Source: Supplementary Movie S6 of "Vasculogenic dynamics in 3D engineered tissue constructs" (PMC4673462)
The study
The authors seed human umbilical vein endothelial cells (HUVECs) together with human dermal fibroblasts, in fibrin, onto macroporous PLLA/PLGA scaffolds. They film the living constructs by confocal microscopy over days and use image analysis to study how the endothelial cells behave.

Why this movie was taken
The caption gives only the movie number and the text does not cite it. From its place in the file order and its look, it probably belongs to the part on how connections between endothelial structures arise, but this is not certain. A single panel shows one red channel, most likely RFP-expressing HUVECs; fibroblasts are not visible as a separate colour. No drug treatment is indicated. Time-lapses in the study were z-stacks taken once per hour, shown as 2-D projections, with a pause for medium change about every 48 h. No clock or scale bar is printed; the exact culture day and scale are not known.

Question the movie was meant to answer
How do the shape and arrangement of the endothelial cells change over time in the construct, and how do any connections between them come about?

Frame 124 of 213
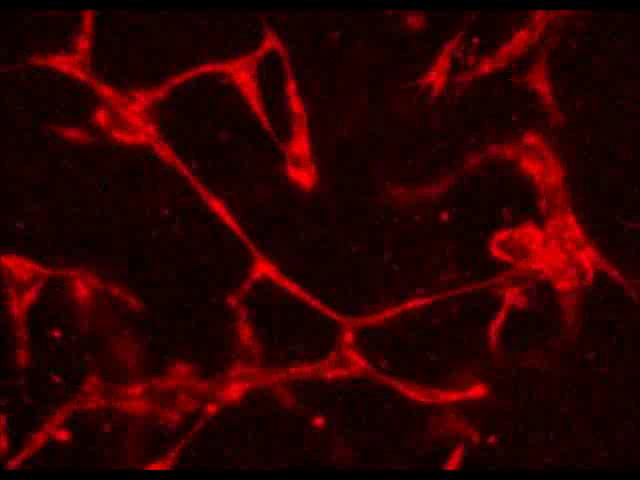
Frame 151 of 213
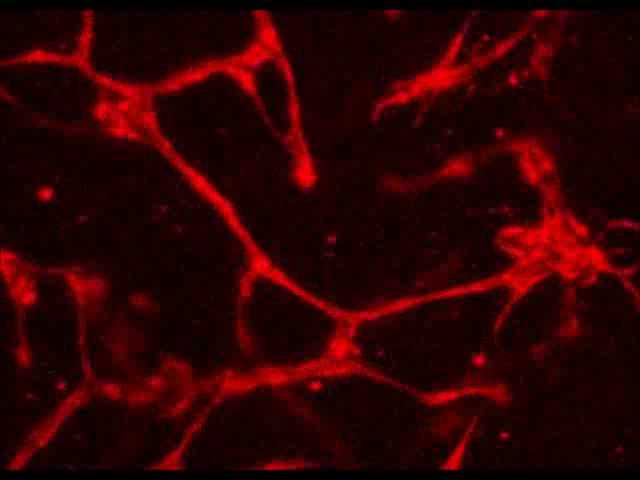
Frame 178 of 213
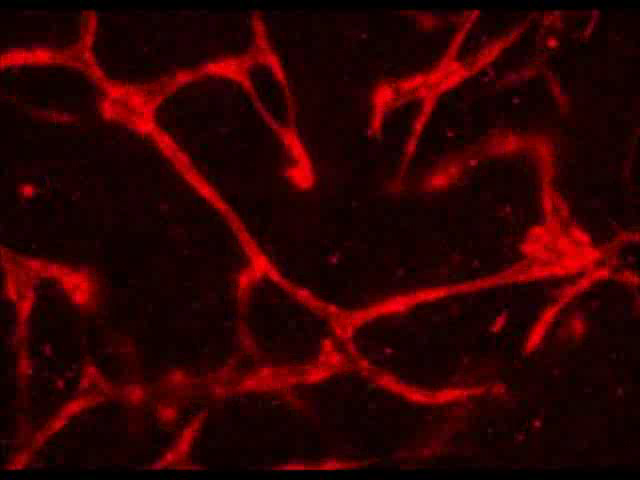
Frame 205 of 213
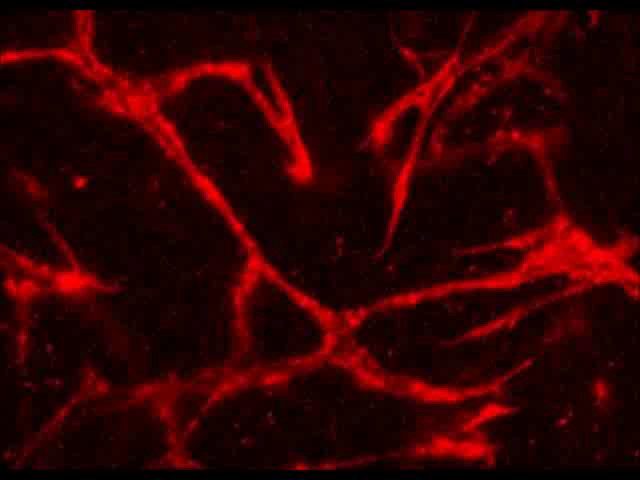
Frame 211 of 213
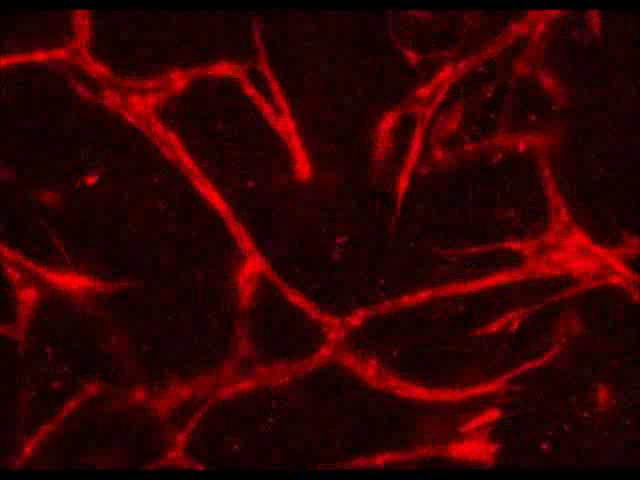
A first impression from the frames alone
Late double-edged profile of the cords: the best lumen candidate in the movie. Seen: in the close-ups at 205 and 211 the upper long strand and the neighbouring cord show two brighter edges with a darker centre. At frames 97-127 the long strand looked like a single solid line. Known: a hollow endothelial cord filled with unlabelled fluid can appear as two rails. Inference: hollowing may start beside the old island and spread along the strand. Two cells lying side by side or a splitting cord would look the same, so this is only a target for checking.

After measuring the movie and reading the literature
Vessel cord briefly shows two bright edges
In the last four images of the film a short stretch of one endothelial cord widens and shows two bright edges, but a flat projection cannot tell an early hollow vessel from touching cells lying side by side.

What cannot be settled comes first: the proposed lumen needs a cross-section, and only flat projections are available. I therefore separate what is seen from what causes it.

Seen: the movie follows red endothelial islands that thin and send out joining cords. On the long upper cord, just outside its island, the profile has two edges in 4 of the last 4 distinct images (frames 202-211) and in 1 of the 35 before, marginally. The centre is 8-21% below the weaker edge, the edges are 8.5-13 px apart, about 10-16 µm by my scale estimate, and the cord is wider than in any of the 34 single-peaked images. The two stretches farther along are double in 0 of 39. Fig. 4A.v shows the same edges. The feature is thus real on one cord, short, and not spreading.

It is not unique to the end. A similar slit appears lower on the same strand at 163-166 and has largely gone by 169-172. The neighbouring cord gives only insecure support.

Cause, untested: the cord is crowded and mobile. Bright bodies run along it, one leaving the island around 178-181 and reaching mid-strand by about 200. The paper's two-colour sprouts show differently coloured cells overlapping and changing place. Touching cells projected from above would give two edges; simulated ones give dips of 0-41%, while a simulated tube gives 5-43%. The ranges overlap, so depth does not decide.

Two measurements go against a simple side-by-side reading. Truly separate strands in Movie S5, at 10-14 px spacing, have a median dip of 57%, and only 1 of 26 is as shallow as here, so two strands with a gap between them are unlikely. And the signal rise that accompanies the edges is not specific: ten single-peaked images have as much summed signal as the least of the double-edged images, and 181-187 nearly match the highest. Against a lumen are the unequal edges, the short extent, the shallower dip in the last image and the earlier slit that closed. I put touching cells at about 48% and an early lumen at about 40%.

The source text that I read and its figures do not discuss a lumen in these cords. The nearest opened lumen study filmed spontaneous HUVEC lumens for weeks under flow, and cord hollowing is reviewed elsewhere. Even if hollow, this would be an ordinary case. Sections of the original stacks at the last four time points, and at 163-166, would decide.

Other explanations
1) Early local lumen or slit between cells (about 40%). For: 4 of the last 4 images; width exceeds all 34 single-peaked images; shallow dip lies in the 0.05-0.43 range of a simulated tube of similar width and is shallower than nearly all matched S5 strand pairs. Against: short, unequal edges; none beyond 45 px; dip falls from 0.21 to 0.08 in the last image; an earlier slit closed; no section. A transient or uneven early lumen is not excluded. 2) Cord splitting into two separated strands (about 5%): S5 comparison is against it (1 of 26), and spacing narrows from 13 to 11 px. 3) Compression, focus or contrast artefact (about 7%): coarse blocks are visible, but the feature holds at one site over 4 images, is 0 of 39 in the neighbouring stretches, and is also in published Fig. 4A.v.

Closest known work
PMC4673462 (source, opened): same field, feature visible in Fig. 4A.v, reported as anastomosis, lumen not discussed. PMC11767722 (opened, passages read): spontaneous HUVEC lumens in fibrin-collagen in 1-h time-lapse for 44 days; nearest lumen result, but with flow and perfusion, and not a two-edge onset beside an island. PMC3899873 (opened, passages read): model paper reviewing cord hollowing, cell-cell repulsion and vacuolation; same candidate process, not this culture. PMC8184799 and PMC5598984: search openings only, not opened. Left as new: at most the site and timing of one unproven opening.

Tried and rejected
Automatic tracing into the island mixed island texture with cord; replaced by fixed line profiles. The loop strut failed as a control because the trace followed one strut; the S5 strand pair served as the visible positive case and is detected. Rejected as tests: dip depth alone, since tube (0.05-0.43) and touching-cell (0-0.41) simulations overlap, depending on assumed blur; and summed signal, since it was equally high without two edges. The right arm is mostly single at the same late images but had dips up to 0.17 at 196-199. S2 was judged by eye.

